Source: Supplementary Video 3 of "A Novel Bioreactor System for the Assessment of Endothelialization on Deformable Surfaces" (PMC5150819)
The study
The authors build a bioreactor that exposes human endothelial cells on an elastic membrane to flow-generated wall shear stress and cyclic stretch together, as at the blood-facing surface of heart-assist devices, and test how the cell layer responds.

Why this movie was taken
It is live imaging during a combined-loading run. Primary human umbilical vein endothelial cells (HUVECs) were grown for three days to a confluent layer on a gelatin-coated PDMS membrane (5 mm diameter inflated area). Medium flows at 0.4 l/min while the membrane is inflated at about 1 Hz to 8% stretch. No fluorescent marker is mentioned for this movie; the view is greyscale. Labels put the bioreactor inlet edge at right and 2 mm from it at left; the arrow, presumably flow direction, points left. The clock runs from 0 to about 17 h 55 min. Scale bar 500 µm. The membrane is curved when inflated, so parts may be out of focus.

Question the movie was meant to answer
How do the coverage and arrangement of the endothelial layer in the inlet-side region behave over many hours of combined flow and cyclic stretch?

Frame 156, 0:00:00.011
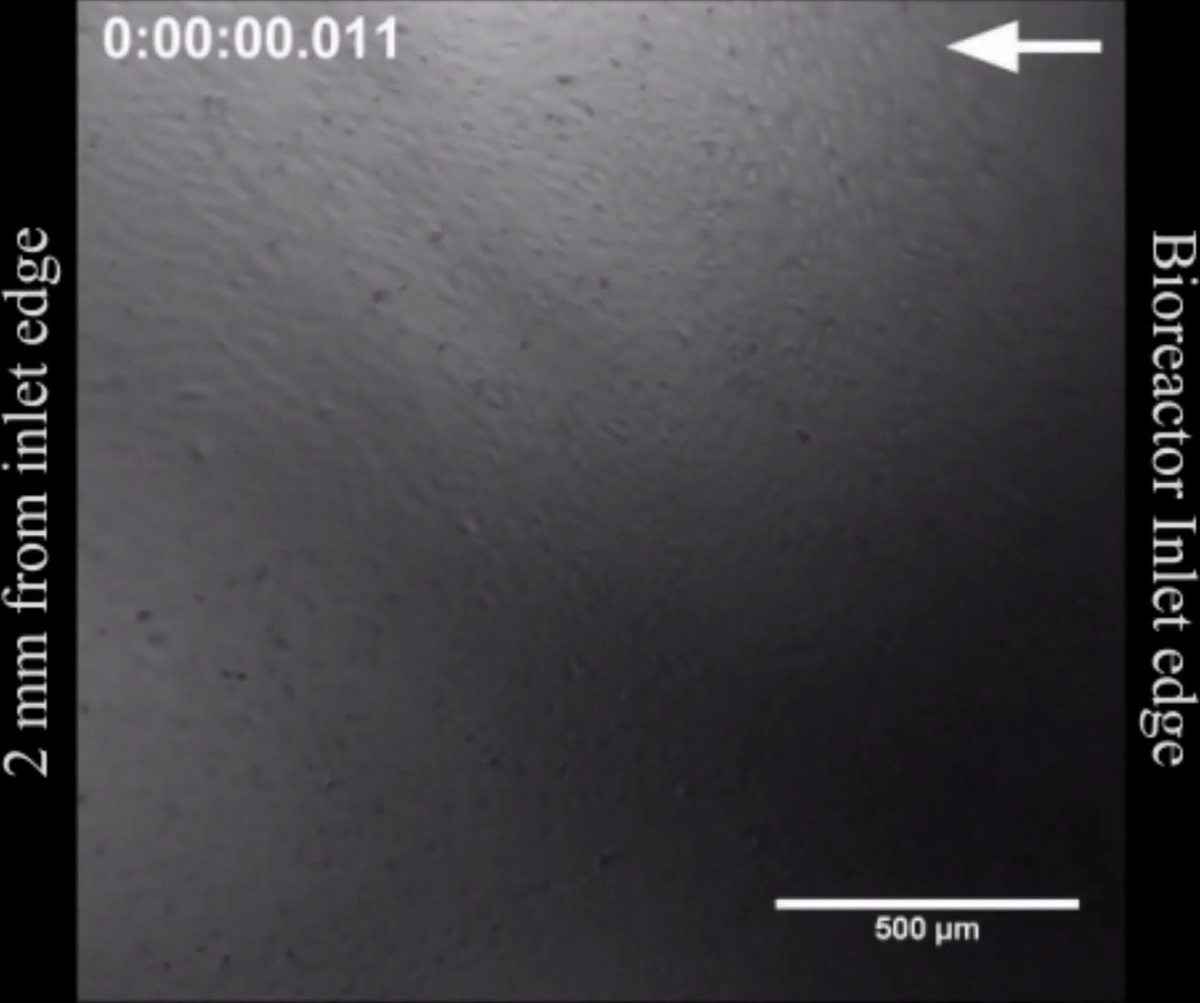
Human umbilical vein endothelial cells form a one-cell-thick living lining here, on a gelatin-coated elastic membrane. In such layers, VE-cadherin junctions hold neighbours together, integrins grip the gelatin, and actin carries tension between the two. From other work, endothelial cells sense flow through junctional complexes such as PECAM-1, VE-cadherin and VEGFR2, and tend to elongate along steady shear. Under cyclic uniaxial stretch they usually turn their stress fibres and bodies across the strain. An inflating membrane stretches in more than one direction, with strain varying by position, so the two cues may agree in some places and conflict in others. The experiment asks whether adhesion and junctions survive both loads for hours near the inlet, and whether the cells reorient.

At the start, the layer looks continuous: where the relief of unlabelled cells can be resolved, closely packed bodies run together without an obvious bare patch. Many are already somewhat elongated and share a local slant oblique to the presumed flow, probably an order inherited from three days of crowded growth, since loading has barely begun. Scattered dark specks may be rounded or dying cells, or debris. Toward the inlet on the dim flank, curvature and poor light hide cell outlines, so confluence there cannot be judged.

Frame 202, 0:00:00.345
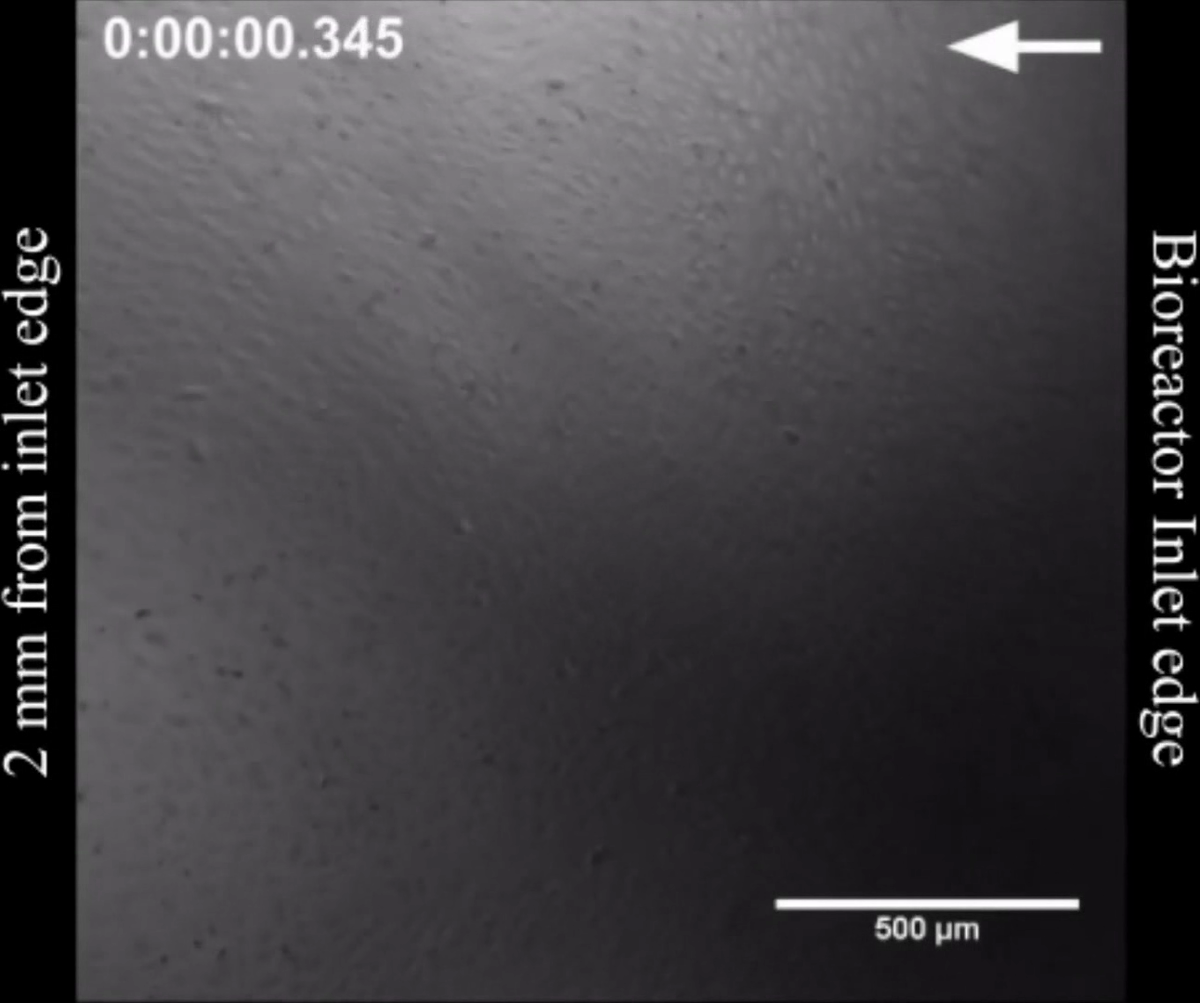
The endothelial layer is being passively deformed by its membrane: a third of a second, about a third of a stretch cycle, is far too short for cells to crawl or rebuild stress fibres. Attached landmarks shift by up to roughly 15-20 µm on the inlet side but hardly at all farther downstream, and those at the top and bottom move slightly toward each other. This graded convergence suggests a small drop in stretch, probably a percent or two in projection, though tilt and changing focus of the curved membrane could contribute.

The visible cells keep their neighbours and oblique slant, and no gap opens, so adhesions and junctions are holding through this part of the cycle. In other endothelia, such strain is passed through integrins and cadherins to actin within a second, while realignment takes hours. One dark speck in the downstream upper part is no longer evident; it may be a loose cell or debris swept off, or just out of focus.

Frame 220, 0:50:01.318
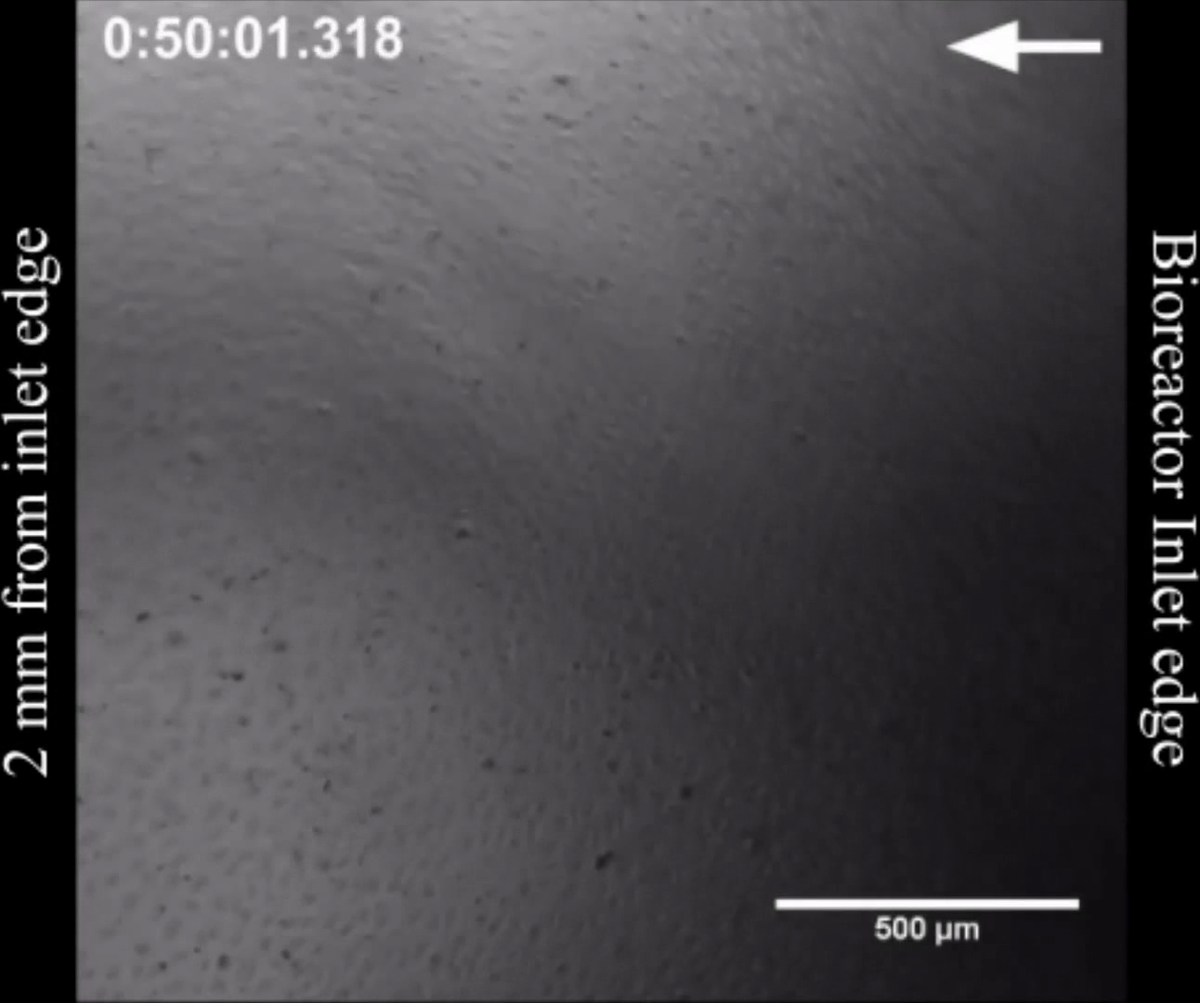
The endothelial layer has held on through its first 50 minutes of flow and roughly 3,000 stretch cycles, with no clear tear or peeling. Many dark landmarks remain in the same pattern. Those nearer the inlet sit about 10-15 µm closer to it, while downstream ones have hardly moved, the same graded shift seen within one cycle, so membrane phase explains it better than migration.

Downstream, in the lower half, closely spaced oval bodies now stand out, probably the raised nuclear regions of flat cells. The smooth ground between them is probably thin cytoplasm rather than bare membrane, though borders are not resolved. They were sharper midway and have since faded, so changing light and focus account for their appearance, not mass rounding.

The oblique order persists where cells are resolved, with no convincing turn. In other endothelia, junctions and focal adhesions signal to RhoA and actin within minutes, but reorientation takes hours, so little visible change is expected yet.

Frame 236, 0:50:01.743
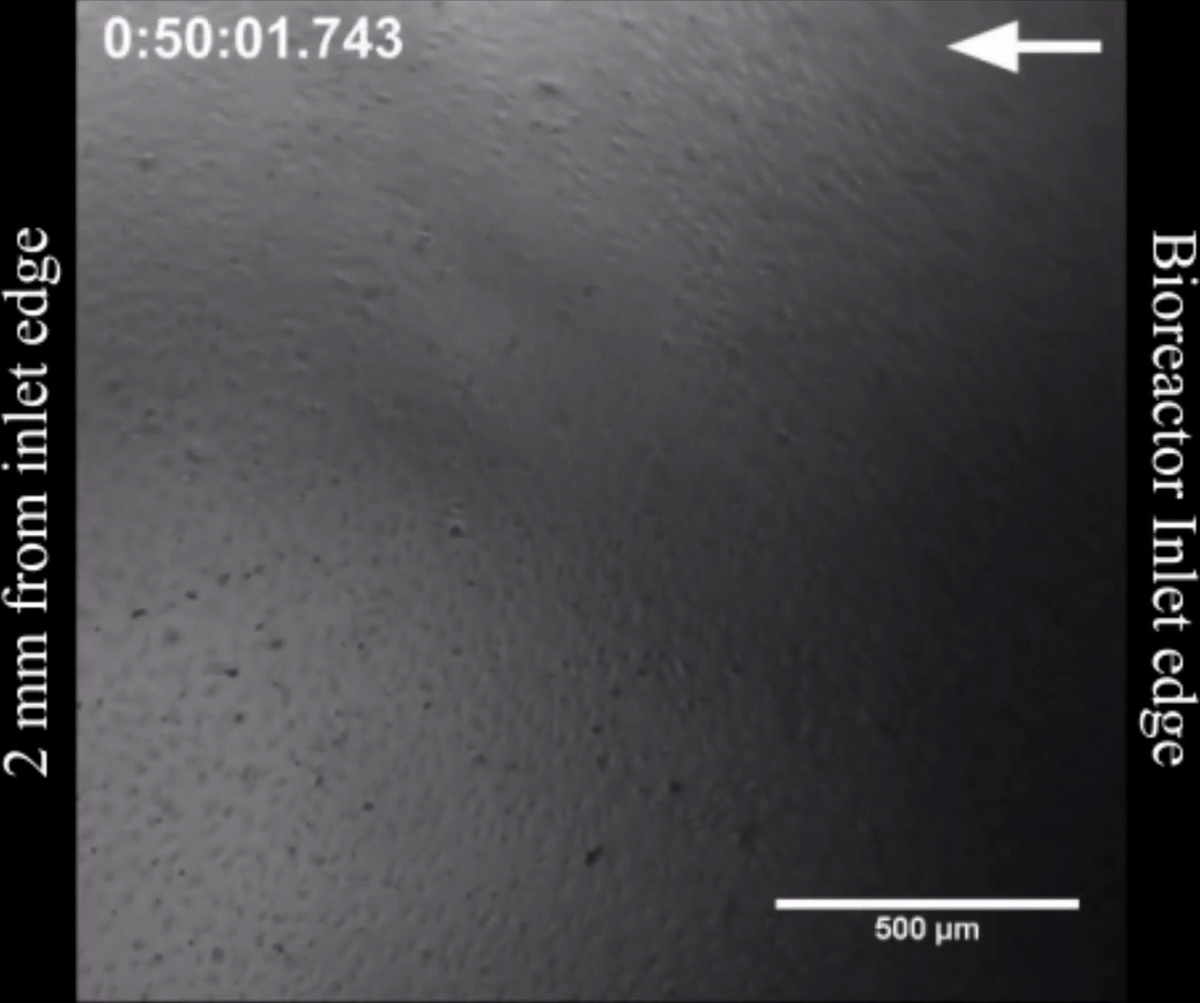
The endothelial layer is riding its membrane through another part of the stretch cycle, probably its relaxing half. Within 0.4 s, attached landmarks toward the inlet move about 20-25 µm downstream, while those near the 2 mm end move only a few micrometres. Upper and lower landmarks also draw slightly together, and most of the shift falls in the later half of the interval. The cells are therefore being shortened by roughly 1-2% in projection in both directions, though tilt and focus may contribute. This undoes the inlet-ward offset seen at 50 minutes, strengthening the case for membrane phase over migration.

Neighbours keep their spacing pattern and slant, with no gap or peeling where cells are resolved, so cell-cell and cell-gelatin attachments probably recoil together elastically. The oval bodies downstream stand out again, too fast for real rounding. Strain in two directions offers no single clear axis of escape, which may weaken the stretch cue for reorientation.

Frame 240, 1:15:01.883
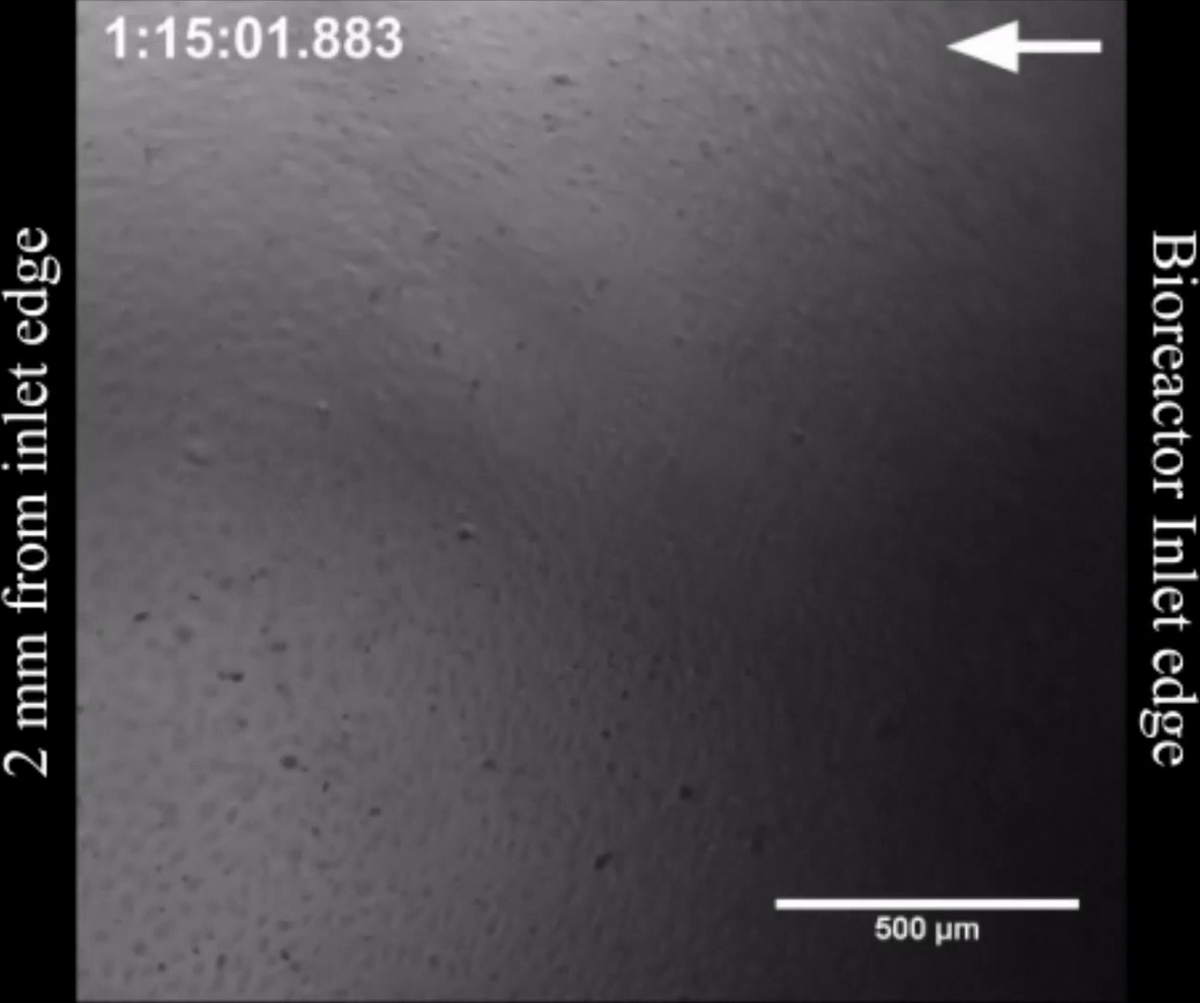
The endothelial layer has come through another 25 minutes, about 1,500 more stretch cycles, with its neighbour pattern largely intact. Lasting landmarks near the 2 mm end sit within a few micrometres of their earlier places, while those nearer the inlet lie about 20 µm closer to it, and upper and lower ones have spread slightly apart. This reverses the previous recoil by a similar 1-2% in both directions, so the cells are probably caught in a more stretched phase rather than migrating upstream.

No gap or peeling edge appears where cells are resolved, and the oblique slant shows no clear turn. The oval bodies downstream look softer again, as expected from focus changing with inflation. Among them, one dark speck is no longer evident and another nearby is more prominent. A few loosely held cells or debris may be leaving or settling, but a coherent sheet remains around them. Junction and stress-fibre remodelling may be under way, but it has not visibly changed cell arrangement.

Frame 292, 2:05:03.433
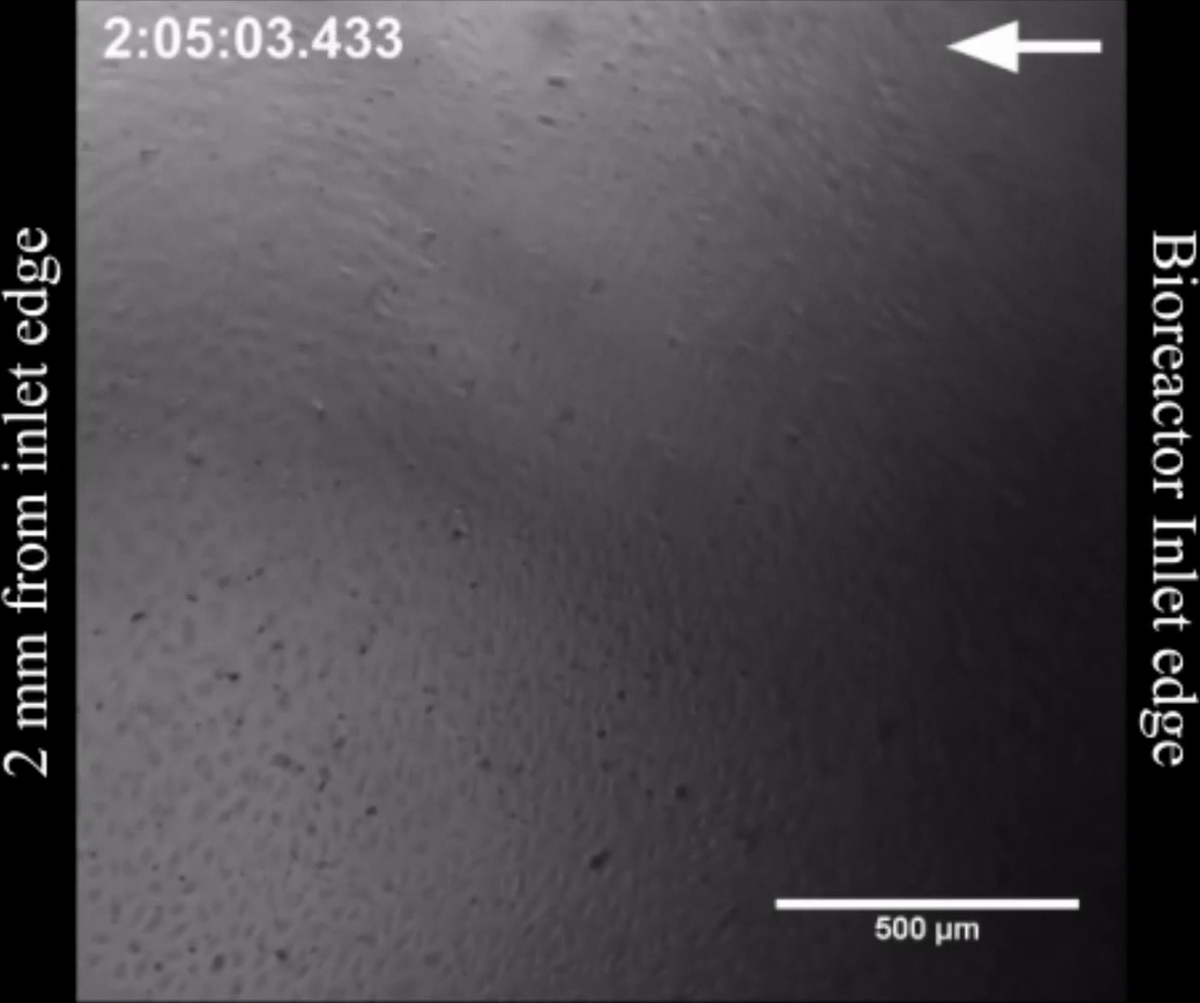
The endothelial cells near the 2 mm end are turning across the presumed flow, while the layer stays adherent and continuous where it can be resolved. At 1:15 their oval bodies, probably nuclear regions, pointed in varied oblique directions, with about 45% of the elongated ones within 30° of crosswise. By 1:40 this is roughly half and by 2:05 about two thirds, the mean axis having steepened from about 60° to 75°. Mid-layer ovals were already close to crosswise and become better ordered. Compact specks among them show no matching elongation, so focus alone does not explain the turn.

Rotation within an intact sheet requires junctions and focal adhesions to be remodelled while carrying load, though neither is visible. In other HUVEC layers under flow, traction peaks 2-6 h after onset, while cells reorient (PMC9165505).

Most lasting landmarks lie only 5-12 µm farther downstream, within single-cycle shifts, so the cells are rotating without detectable collective crawling. A few dark specks have changed, one appearing mid-layer, with no gap around them.

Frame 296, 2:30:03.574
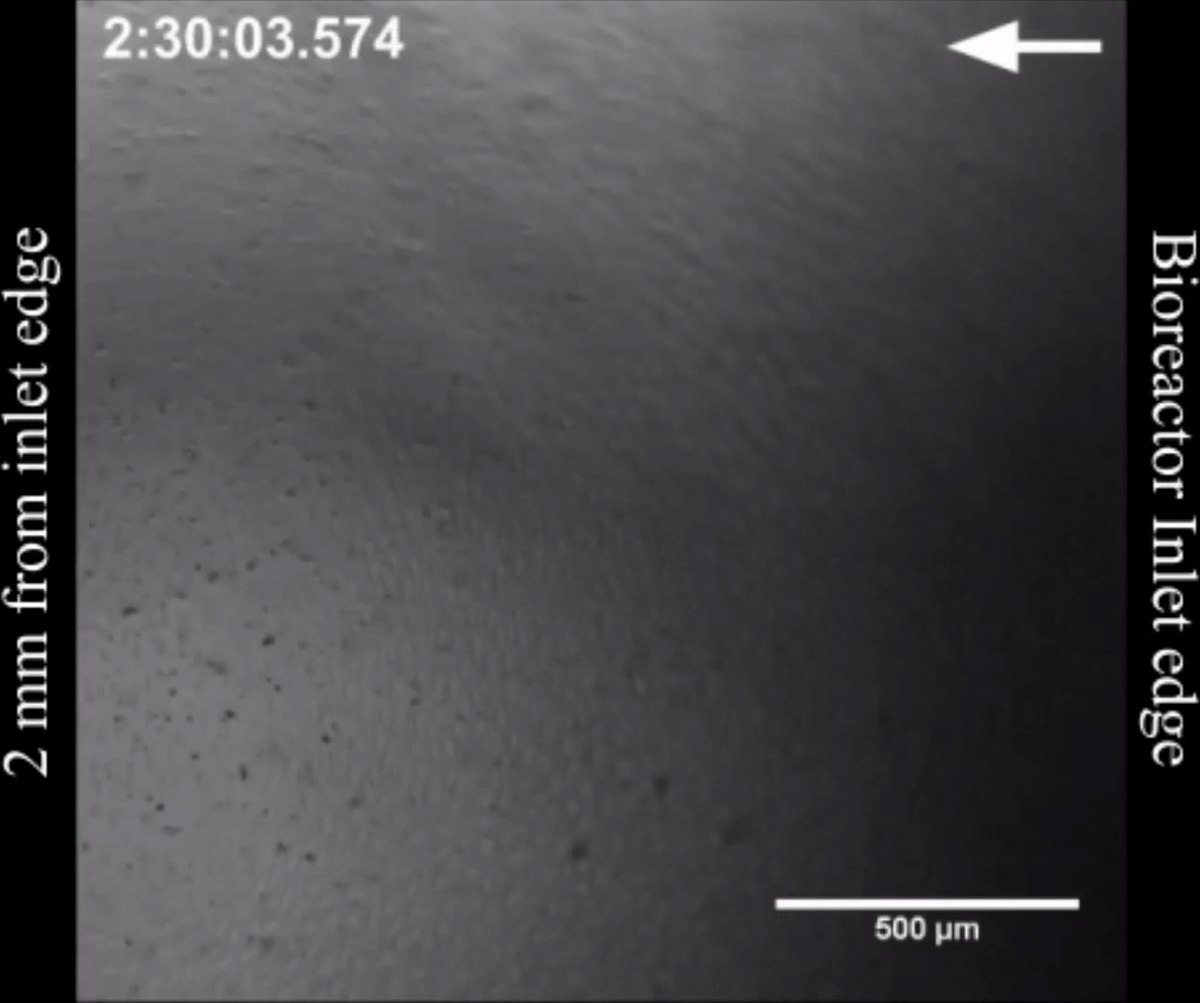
The endothelial layer still moves as one attached sheet after another 25 minutes and about 1,500 stretch cycles, now caught in a strongly relaxed part of the cycle. Landmarks toward the inlet lie about 40-50 µm farther downstream, against roughly 15 µm near the 2 mm end. Lower landmarks have also moved upward by about 10-15 µm, while upper ones where they can be matched have moved down. This resembles the earlier recoil but is larger, so a fuller deflation is likely; slow membrane slackening or stage drift could add to it. The smooth gradient fits a sheet recoiling with its support better than flow dragging cells, which should distort the pattern more irregularly.

The oval bodies have nearly vanished while several specks among them stay sharp, so the specks probably sit at a different depth. Some specks have gone and others appeared, without a visible gap. Fading ovals are not evidence of cell loss. They also mean that the crosswise turn seen near the 2 mm end at 2:05 cannot be followed in this view, because the soft relief cannot show how far those cells have rotated.

